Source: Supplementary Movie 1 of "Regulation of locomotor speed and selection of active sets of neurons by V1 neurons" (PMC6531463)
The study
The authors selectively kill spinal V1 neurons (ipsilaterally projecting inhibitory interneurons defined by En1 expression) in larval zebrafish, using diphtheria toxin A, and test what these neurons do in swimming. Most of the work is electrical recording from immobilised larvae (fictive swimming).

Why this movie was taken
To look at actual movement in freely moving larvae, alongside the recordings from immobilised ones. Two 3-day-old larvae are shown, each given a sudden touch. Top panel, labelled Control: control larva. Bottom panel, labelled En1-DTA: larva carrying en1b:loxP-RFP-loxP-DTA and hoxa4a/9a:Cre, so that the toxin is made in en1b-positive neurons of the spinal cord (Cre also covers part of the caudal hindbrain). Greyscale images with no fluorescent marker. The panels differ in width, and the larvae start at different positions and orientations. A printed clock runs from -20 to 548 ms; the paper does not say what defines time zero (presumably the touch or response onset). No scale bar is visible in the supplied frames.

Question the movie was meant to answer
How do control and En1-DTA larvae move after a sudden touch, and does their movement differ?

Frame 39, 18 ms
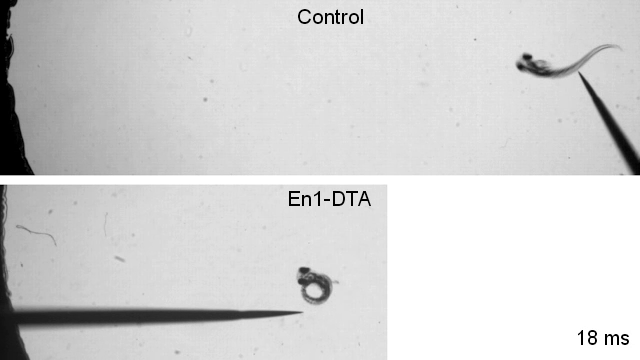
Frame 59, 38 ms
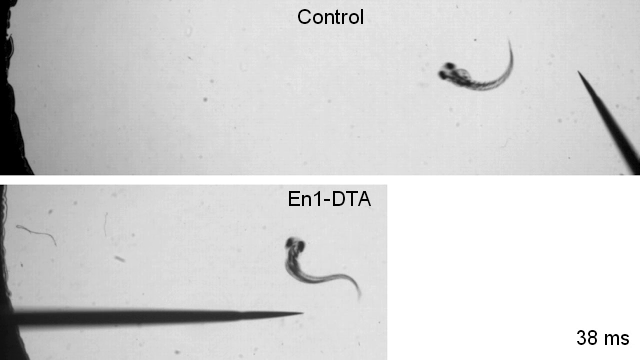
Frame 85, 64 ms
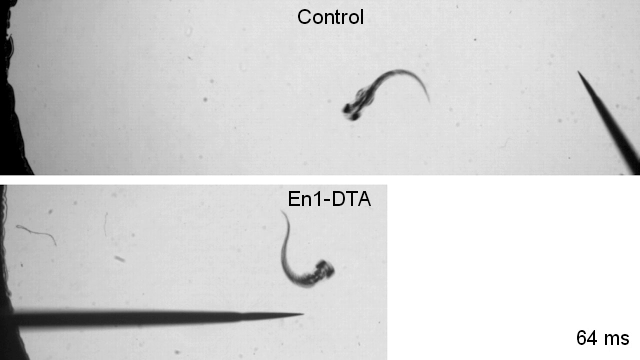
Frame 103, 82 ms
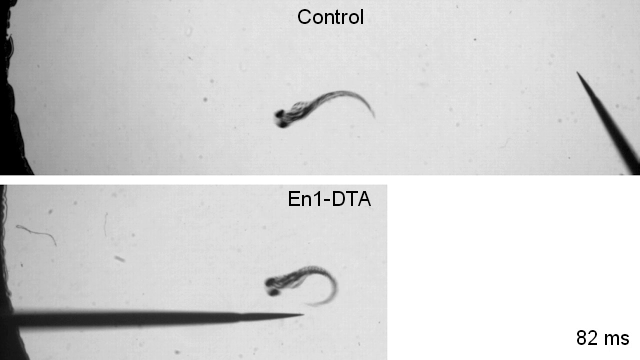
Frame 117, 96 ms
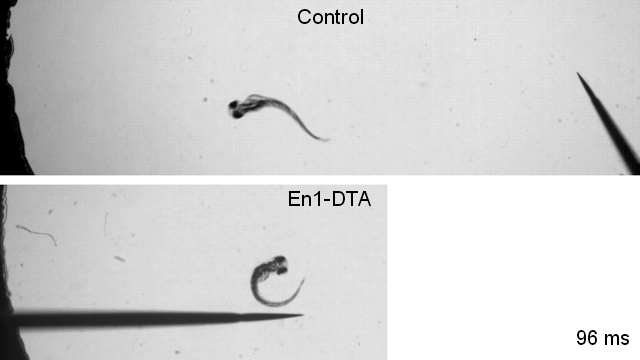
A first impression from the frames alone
Bend depth collapses while the cycle stays near 45-52 ms: the ablated larva starts at the rhythm the control only reaches late. Seen: apart from a brief speed-up near 200 ms, the En1-DTA cycle is near 19-22 Hz both in closed coils (38-160 ms) and in shallow forward swimming (about 262-462 ms). The control falls from about 60 Hz to 22-24 Hz. Known: in larval zebrafish, stronger drive usually recruits faster circuits and raises frequency. Inference: without V1 cells, strong drive may be turned into stronger or longer motor output rather than a faster rhythm, perhaps because slow-type neurons are no longer silenced. Hydrodynamics is a rival: a deep coil takes longer to unwind.

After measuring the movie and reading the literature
Without V1 cells, bends weaken but rhythm stays slow
In this movie one zebrafish larva lacking the spinal V1 inhibitory neurons answers a touch with body bends several times deeper than its later swimming, yet at about the same slow beat apart from a brief speed-up, whereas one normal larva starts fast and slows down; the authors already report this uncoupling of bend depth from beat rate.

Limits first: this is one larva per group, with no other movie and no nerve recording, so the movie shows movement, not cause.

V1 neurons inhibit motor circuits on their own side during each burst. The question was whether a larva without them loses bend depth over time while keeping one slow beat. It does, with an exception. From midlines fitted to every frame, 7 of 9 En1-DTA cycles last 45-50 ms while half-amplitude falls about 8-fold, from 206 to 25 degrees. The control begins at 16-18 ms and lengthens to 35-45 ms as it weakens. The other 2 of 9 ablated cycles last 30-34 ms, with bends still deep. They follow a held bend with the tail lying across the needle; a second touch is possible but unproved.

That exception, and the slow beat during shallow bends, argue against drag on deep coils as the sole cause. Stronger evidence is in the paper: in immobilised larvae, frequency just after stimulation is 28.0 Hz (57 fish) against 54.8 Hz in 73 controls, and example traces show strong then weak bursts at similar spacing, also when the toxin is confined to the spinal cord. Mechanics may contribute, because this moving larva beats at about 20 Hz and its early bending speed is no higher than the control's.

The finding is real but not new. The authors write that frequency is nearly constant and does not reflect movement strength, and cite this movie for a low-frequency beat with very large bends, using the word decoupling. A reviewer remarks on it too. The first reader's broad inference matches the paper. The added reason, unsilenced slow neurons, is shown to occur but not to set the period; the paper credits loss of the inhibition that ends each burst. Silencing V1 in mouse cord gives similar slowing; suppressing V2b in zebrafish speeds the beat.

One detail I did not find reported: wave travel. A bend passes six midline segments in 5.4-6.3 ms in 5 of 5 early deep flips and 12.4-18.1 ms in 7 of 7 late shallow ones, at a similar cycle; one deep flip at the needle took 11.9 ms and does not fit. In the control, delay and period lengthen together. Wave travel may thus follow drive strength rather than period, but geometry or passive mechanics could produce this. It is a lead for paired rostral and caudal nerve recordings, not a result.

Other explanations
1. Hydrodynamics: a deep coil takes longer to unwind. For: En1-DTA early mean trunk bending speed (10-17 deg/ms) is no higher than control's (15-23 deg/ms), so larger excursions take longer. Against: the rhythm is equally slow with shallow bends (44-49 ms at 25-50 deg); excursions of 244-259 deg are crossed in 13-17 ms, 3 of 3 half-cycles at 172-215 ms; slowing exists in immobilised fish. Sole cause about 5%; contributor to 20 rather than 28 Hz about 50%.
2. Individual variation or temperature between two larvae. For: n = 1 each, temperature of the movie not given. Against: group fictive data. Sole cause about 5%.
3. Two modes, a struggle- or coil-like response then slow swimming, that happen to share a period. For: delay is about 0.09-0.16 of a cycle in early flips and 0.27-0.42 in late ones; the authors compare the decoupling with struggling. Against: the wave still runs head to tail. About 25%, compatible with V1 loss as the cause.
4. The fast interval is a response to brushing the needle. For: the tail overlies the needle just before. Against: contact cannot be proved in a 2D view. About 40%.
5. Tracking artefact: unlikely for the trunk (overlays); tail values at about 25-35 and 140-190 ms are unreliable.

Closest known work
Nearest: PMC6531463 (source; opened): same finding in fictive swimming and stated for this movie. Left as new: only per-cycle numbers and the wave delay, in one larva.
PMC6759197 (opened, passages): silencing V1 in neonatal mouse cord slows the rhythm and increases drive and spikes per cycle; same principle, limbed animal, no escape.
PMC6701946 (opened, passages): suppressing V2b neurons in larval zebrafish raises tail-beat frequency with no significant amplitude change; opposite sign, different class.
PMC4183566 (opened, passages): strychnine in spinalised larvae reduces rostrocaudal phase consistency; broad glycine block, no V1 specificity.
PMC10169611 (review; opened, passages): links V1 ablation to reduced inhibition and 'a longer intersegmental delay and locomotor cycle period'. Here the early delay (5.4-6.3 ms) is slightly longer than in control fast swimming (3.4-5.0 ms), which agrees in milliseconds, but is a smaller share of the cycle.
PMC8921517 (abstract only): V0v neurons and S-shaped slow swimming; different cells.

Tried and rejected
Connected-component outline: the body merges with the needle, so a beam-search midline was used. Tail angle for En1-DTA periods: rejected where the tail overlaps itself or the needle. Longer plateau at peak bend as the cause of the long cycle: not seen as a general feature; time share near the extremes is mostly 0.45-0.65 in both larvae, but 0.77 in the En1-DTA half-cycle from 122 ms. Head-heading peaks as an independent check agree early (54, 101, 150 ms; troughs 30, 80, 126 ms) but are noisy late. Zero-crossing wave delay is biased by body offset and was replaced by mid-level crossing. The first control cross-correlation window hit 20 ms in 2 of 6 estimates because of the touch bend or needle. Late control trunk angle is weak and not relied on.

